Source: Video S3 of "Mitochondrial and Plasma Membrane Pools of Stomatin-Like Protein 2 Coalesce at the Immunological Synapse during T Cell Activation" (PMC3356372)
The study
SLP-2 was already known as a protein of the mitochondrial inner membrane that also takes part in T cell activation. The authors ask where SLP-2 is in T cells and whether its distribution and mobility change when the T cell receptor is engaged.

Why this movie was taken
It is a photobleaching test on stimulated cells; a companion movie shows non-stimulated cells. Human Jurkat T cells stably expressing SLP-2 fused to gfp (green, the only fluorescent channel) were left to adhere to polylysine-coated glass for 10 min, then stimulated with the anti-CD3 antibody OKT3 (1 µg/ml) for 15 min before confocal imaging. Forty images were taken over 375 s, about 9.5 s apart on average. Three were acquired before bleaching; then the area marked by the red arrow was bleached with 100% laser power for 3 s. The arrow is a drawn label. Single panel; no clock or scale bar is visible in the frames supplied.

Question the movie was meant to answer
After bleaching, what happens to the SLP-2-gfp signal in the marked area of a stimulated T cell over the next minutes?

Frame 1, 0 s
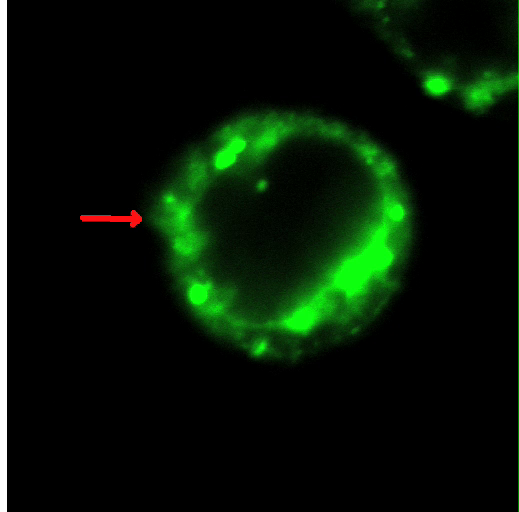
This Jurkat T cell has a large nucleus that squeezes its cytoplasm into a thin rim, and SLP-2-gfp fills that rim while the nucleus stays dark. SLP-2 is known as a mitochondrial inner-membrane protein. Stomatin-family proteins generally oligomerise and associate with cholesterol- or cardiolipin-rich membrane, so they can act as scaffolds. The brightest SLP-2-gfp lies in compact, saturated bodies, the largest massed against one flank of the nucleus; these are probably clustered mitochondria, although no second marker confirms it and overexpression could exaggerate them. Dimmer, mottled SLP-2-gfp spreads through the rest of the rim out to the cell edge. That could be a plasma-membrane pool, or mitochondria lying out of focus within a fraction of a micrometre of the surface, which this image cannot separate.

OKT3 has been engaging the CD3 chains of the T cell receptor for about 15 min, so signalling should be under way, though nothing here reports it directly. The cell is still round, and its unevenly distributed SLP-2 cannot be credited to stimulation without the non-stimulated movie.

Bleaching has not happened yet: the marked edge, which bulges slightly, still carries moderate SLP-2-gfp. Once its fluorophores are destroyed, signal can return mainly if unbleached SLP-2-gfp moves in, by diffusion within connected membrane or by travel of whole organelles.

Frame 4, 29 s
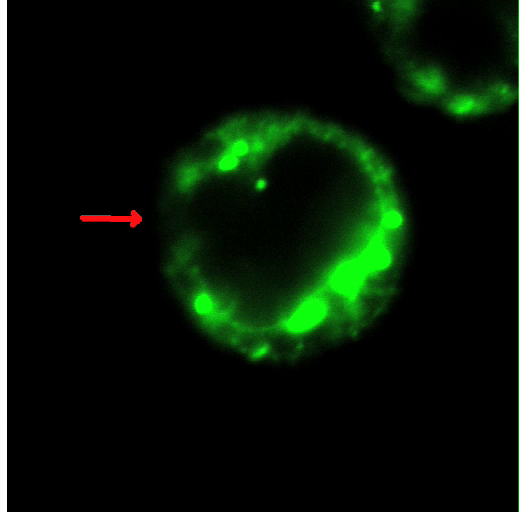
The bleaching pulse has destroyed about 85% of the gfp fluorescence at the marked edge. SLP-2-gfp there dips only slightly by 19 s, then by 29 s the upper half of a short stretch of rim falls almost to the darkness of the nucleus, while a remnant of more than a quarter survives toward its lower end. The SLP-2 itself is presumably still there, just invisible, so this is not the T cell removing it. The edge also no longer bulges, but a dark protrusion could be hidden.

The loss is mostly local: the rim beyond either shoulder keeps its signal, and the bright bodies nearby and across the nucleus remain saturated, though saturation could hide modest dimming. Freely soluble gfp would spread through cytoplasm within seconds, blurring this gap and dimming the whole cell. Most SLP-2-gfp is therefore probably held in membranes or separate organelles, which fits both a mitochondrial and a plasma-membrane pool. One exception is the very faint haze over the nucleus, which drops by about a third even far from the gap; a small diffusing pool may have been depleted, or the beam may have bleached cytoplasm above and below. Several bodies shift slightly, before the bleach as well as after it, so organelle movement or focus drift could later mimic recovery.

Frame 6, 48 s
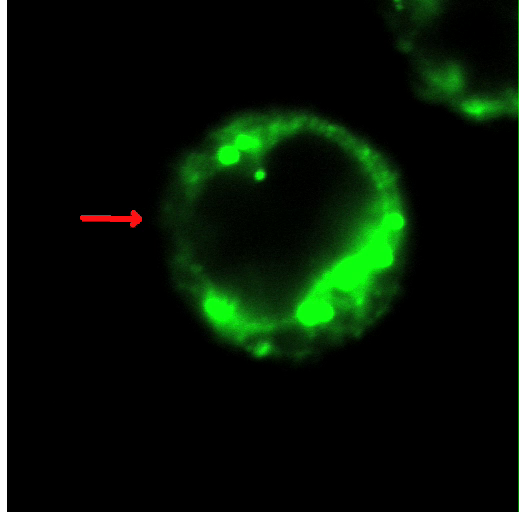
SLP-2-gfp has begun a small, uneven return: about 20 s after the gap was first seen, the upper half of the bleached rim has regained not quite a tenth of what it lost, rising in each frame since the pulse. The gain appears as a faint haze along the cell edge beside unbleached rim, so a little SLP-2-gfp is probably entering from there, although the dark bulge coming back into focus could contribute. The lower half does the opposite, its remnant fading by about a quarter. Many freely diffusing membrane proteins would refill more of a gap a few micrometres wide in this time, so most SLP-2 here is probably slowed by scaffolding or confined to separate mitochondria.

The bright bodies, meanwhile, rearrange. The one below the gap broadens and shifts away from it, a third appears beside the upper pair, and the large perinuclear mass closes up with its lower neighbour. Mitochondria could be moving or clustering, but changes across the whole cell could equally mean that it is rolling or shifting in focus. None of these bodies enters the gap.

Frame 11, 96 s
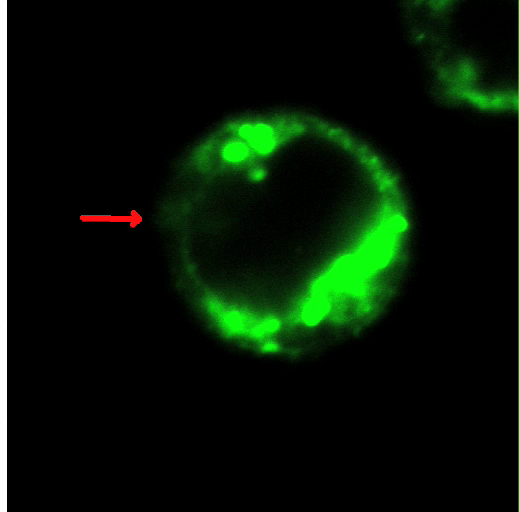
SLP-2-gfp return has slowed: about 70 s after bleaching the upper half of the marked rim has regained roughly a tenth of its loss, most of it in the first 30 s and little since, while the lower half has regained nothing. A small pool may exchange quickly and the rest hardly at all, which fits proteins held in scaffolds or in separate organelles. A weak haze now outlines a shallow bulge at the edge, so the protrusion I thought lost at 29 s probably persisted, merely darkened. A faint thread also follows the nuclear side of the rim; it may be a thin layer of SLP-2-bearing membrane.

The shoulders of the gap have faded too. Bleached and unbleached SLP-2 could be mixing there, or labelled organelles could have left the focal plane.

Elsewhere the bright bodies regroup gradually: the upper ones enlarge and merge, while the body below the gap breaks into smaller, dimmer granules extending away from it. Mitochondria are probably being rearranged, though a tilting cell could bring some into focus and others out. None carries signal into the gap.

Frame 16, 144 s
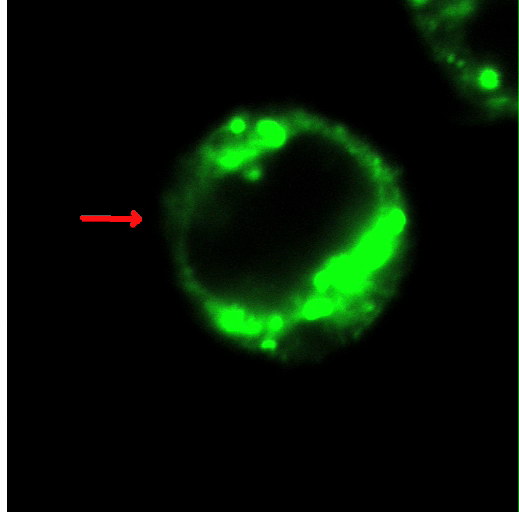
SLP-2-gfp keeps returning to the bleached rim, slowly and only in part. From about 115 s the faint thread along the nuclear side thickens, and by 144 s it forms a dim, continuous band joining the unbleached rim at both ends, while the outer bulge stays a weak haze. The gain is almost all in the upper half, which has now regained somewhat under a fifth of its loss; the lower half is still no brighter than a minute earlier. A minority of SLP-2 therefore probably moves in, by slow diffusion in membrane or as thin mitochondria sliding along the nucleus.

The bright bodies still do not enter. The upper group separates into distinct bodies, one moving toward the cell edge, and the perinuclear mass parts from its lower neighbour, so the earlier merging was probably close packing rather than fusion. In the unbleached neighbouring cell a compact body also appears, showing that organelle movement or focus drift alone can add signal and might contribute to this recovery.

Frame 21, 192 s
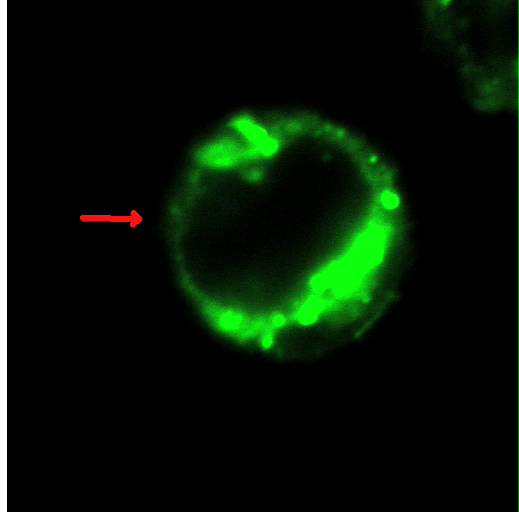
SLP-2-gfp in the bleached rim gains little more: nearly three minutes after the pulse the upper half holds about a fifth of what it lost, reached by about 170 s, and the lower half has barely changed. What changes is mainly its layout. The nuclear-side band and the outer haze, separate at 144 s, draw together into one thin layer against the cell edge. The cytoplasm here is probably thinning as the nucleus shifts or the cell tilts, so any local brightening could be compaction as much as arriving SLP-2. A small SLP-2-gfp granule also appears inside the upper half from about 154 s and stays near the cell edge. It cannot be followed in from unbleached rim, so an organelle may have moved in along the rim or simply come into focus.

The large bright bodies keep moving without filling the gap. A round body separates from the upper end of the perinuclear mass, and two upper bodies join into a rod, by contact or true fusion. A fine, straight SLP-2-bearing thread sharpens near the opposite cell edge by 183 s, perhaps a thin mitochondrion or a membrane fold. The neighbouring cell's bright body leaves view as that cell shifts.

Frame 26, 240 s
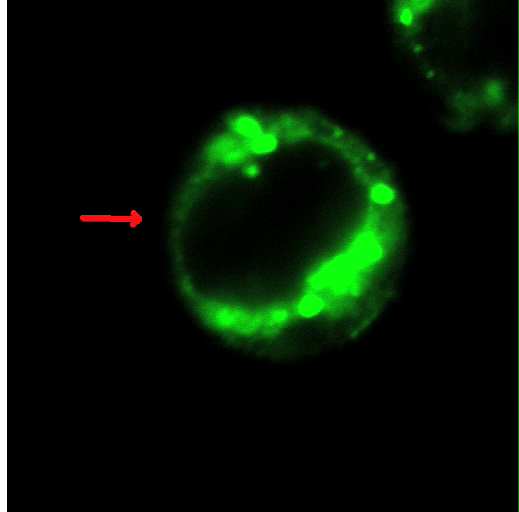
SLP-2-gfp recovery in the bleached rim has stalled: over three and a half minutes after the pulse, a thin, dim layer joins the unbleached rim at both ends, and its change since 192 s is within flicker. The small exchangeable pool may already have mixed in, leaving most SLP-2 here held in scaffolds or in separate bleached mitochondria. Very slow exchange would look similar, and fading from repeated imaging could hide a small gain. The small granule in the upper half brightens until 231 s and has faded by 240 s with little travel along the rim, so it probably left the focal plane rather than spreading its SLP-2 into the surroundings.

The upper rod resolves into two rounded bodies by 231 s, so its parts had probably touched rather than fused. The perinuclear mass shortens and its lower end rounds up, while the body below the gap dims without sending visible signal into it. A granule beside the nucleus sharpens by 212 s as one near the lower cell edge fades from view by 240 s. Mitochondria are probably shifting, but tilt or focus drift remains possible, particularly as the neighbouring cell moves further into view, with a bright body again visible.

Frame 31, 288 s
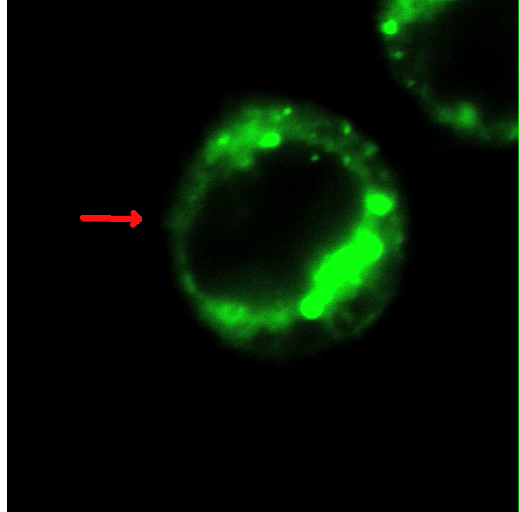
SLP-2-gfp in the upper half of the bleached rim spreads over a wider band without becoming brighter. From about 260 s the thin layer there broadens by roughly a quarter into a mottled, still dim band, continuous with the unbleached shoulder above, and by 288 s a faint bulge shows again at the cell edge. Its peak brightness stays where it was at 192 and 240 s, and the lower half is unchanged. The nuclear border recedes as the band widens, so the simplest reading is a thicker slice of cytoplasm in view; SLP-2-bearing cytoplasm spreading down from the shoulder is possible, but further exchange along a membrane is not needed to explain it.

Focus or tilt is a serious alternative because the whole cell changes: the two upper bodies become one that then shrinks, the granule beside them blurs, and new small granules sharpen along the opposite upper rim. The perinuclear mass rejoins its lower neighbour by 279 s, again probably close packing. Below it, a thin SLP-2-bearing ring closes around a dark pocket near the cell edge, perhaps a vacuole or a fold of membrane. No large bright body enters the gap.

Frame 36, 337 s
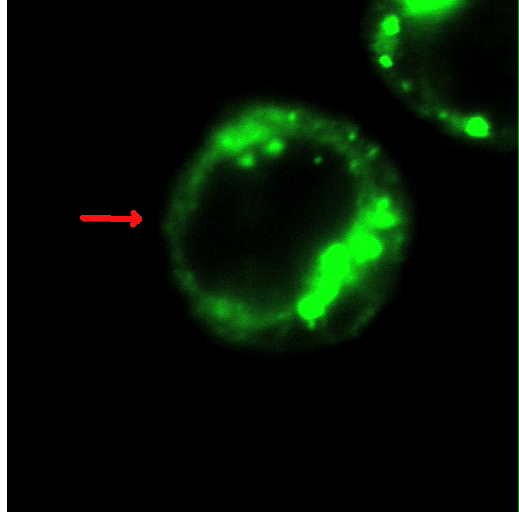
SLP-2-gfp in the bleached rim remains on its plateau. The upper shoulder brightens, mostly after 317 s, but the marked rim beneath it only flickers around its 288 s level, and the lower half neither brightens nor widens. More than five minutes after the pulse, the upper half still shows about a fifth of what it lost and the lower half no net gain. A small granule sits near the upper end of the bleached stretch from about 288 to 327 s and another shows at the bulge around 298 to 308 s, so small SLP-2-bearing organelles or membrane patches probably do pass through this rim, or in and out of its focal plane. The lower shoulder fades meanwhile, narrowing its contrast with the bleached rim; that could reflect mixing with bleached SLP-2 or cytoplasm leaving focus.

Focus or tilt still competes: bodies in the unbleached neighbour brighten strongly, and a second rounded body sharpens beside the nucleus below the upper shoulder. The perinuclear mass also pinches into distinct lobes, and the body above it grows a small knob by 317 s. These are probably packed mitochondria shifting against one another, since contact, fission and tilt look alike here. None of these large bodies enters the gap.

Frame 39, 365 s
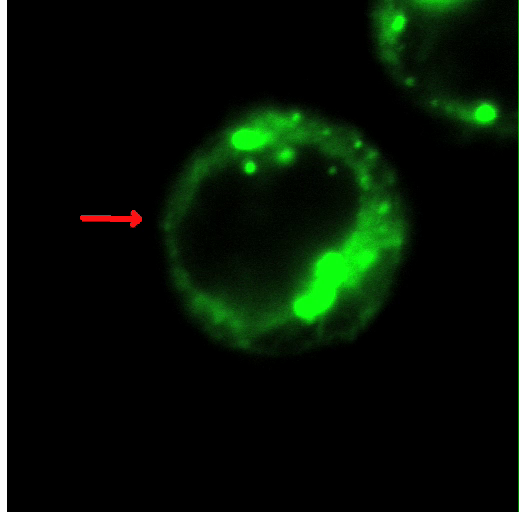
SLP-2-gfp makes no further gain in the bleached rim. Almost six minutes after the pulse, a dim band still runs down from the upper shoulder to about the middle of the marked edge, while the lower half narrows by about a fifth as the nucleus comes closer to the cell edge. Its brightness does not change as it narrows, so what varies here is the thickness of cytoplasm in view rather than the SLP-2 it holds. Recovery therefore stays incomplete, consistent with mostly scaffolded or organelle-confined SLP-2 plus a small mobile fraction whose size this movie cannot fix.

The bright bodies show how readily position or focus alters signal. An upper-shoulder body condenses into a saturated oval by 346 s, while those above the perinuclear mass fade progressively into diffuse cytoplasmic signal, and bodies in the unbleached neighbour dim too. Mitochondria are probably moving through the focal plane, by their own transport or as the cells tilt, rather than releasing SLP-2. None of these large bodies enters the gap; only a small granule shows again at the bulge.

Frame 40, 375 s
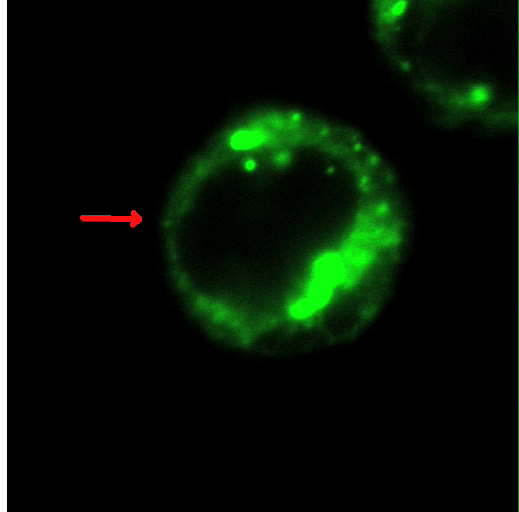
SLP-2-gfp in the bleached rim does not change measurably in this last interval. Six minutes after the pulse, a dim band still reaches down from the upper shoulder and thins to a faint layer along the lower half, well below the unbleached rim near the upper bodies. In this stimulated cell, the return is therefore slow and partial. Most SLP-2 at this edge is probably held in scaffolds or separate organelles, with a small part exchanging slowly. One cell with shifting cytoplasm cannot fix that fraction or show that OKT3 caused the slowness; that needs the non-stimulated movie.

The perinuclear mass stretches slightly toward the lower rim, and one body beside the nucleus dims, probably as mitochondria shift or leave focus. The neighbouring cell moves away and its saturated body fades, while most granules in the bleached cell keep their places. The neighbour is thus probably moving or rolling by itself, so its brightness changes were weaker evidence for shared focus drift than I implied.

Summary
SLP-2-gfp in this Jurkat T cell occupies the cytoplasm around a large nucleus, as dim, mottled signal along the rim and as saturated bodies, probably clustered mitochondria. The 3 s pulse destroyed about 85% of gfp fluorescence at the marked edge between 19 and 29 s, while the bright bodies stayed saturated. The upper half of the gap regained roughly a tenth of its loss within about 30 s, crept to about a fifth by about 170 s, and then stayed on a plateau to 375 s. The lower half showed no net gain. Later widening and thinning of the band followed the thickness of cytoplasm in view, not its brightness. Throughout, the large bodies shifted, packed together and separated, but none visibly entered the gap; small granules did appear in it for a time. SLP-2 is therefore probably held mostly in scaffolds or separate organelles, with a small exchanging part. In the related protein stomatin, forms that oligomerise and bind cholesterol-rich membrane have the smallest mobile fractions, and cortical actin holds part of the pool (PMC5456319).

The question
In this stimulated cell, SLP-2-gfp in the marked area is largely lost and returns only partially, then stops. Compare 0 s (before bleaching), 29 s (darkest upper rim), 58 s (first faint haze), 173 s (dim band) and 375 s (no brighter). Peak brightness along the whole marked rim regains about one-eighth of its loss, and total light in the area does not recover at all, because the rim also thins. In the companion non-stimulated cell, measured the same way, SLP-2-gfp forms a sharp line at the cell edge and regains about half. The movie answers the question partly. The difference fits less mobile SLP-2 after OKT3, but it rests on one cell each, with different rim layouts, so an effect of stimulation is not shown. Imaging fade or focus could hide a little recovery: an unbleached stretch of rim lost about a seventh. Membrane diffusion and organelle movement cannot be separated; many cells would have to be measured.

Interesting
1. The body below the gap is saturated at 0 s, still bright at 192 s, and diffuse by 337 s, without visibly filling the gap. Mitochondria could be dispersing, or leaving focus. Its dimming is clear; the cause is uncertain. Fast z-stacks with a mitochondrial matrix marker would decide.

2. Small SLP-2-gfp granules lie within the nuclear outline, one at 0 s and several at 337 and 375 s. They could be mitochondria in nuclear folds, or lying above or below the nucleus; I favour these over nucleoplasmic SLP-2, with moderate confidence. A nuclear envelope marker with z-stacks, or correlative electron microscopy, would test this.

3. A fine thread lies near the cell edge opposite the bleach at 192 s, and from about 279 s thin strands there ring a dark pocket that persists to 375 s. Thin mitochondria, membrane folds or SLP-2-bearing membrane around vacuoles are possible; low confidence. Plasma membrane, mitochondrial and endosomal markers, plus staining of endogenous SLP-2 to check for overexpression effects, would distinguish these.

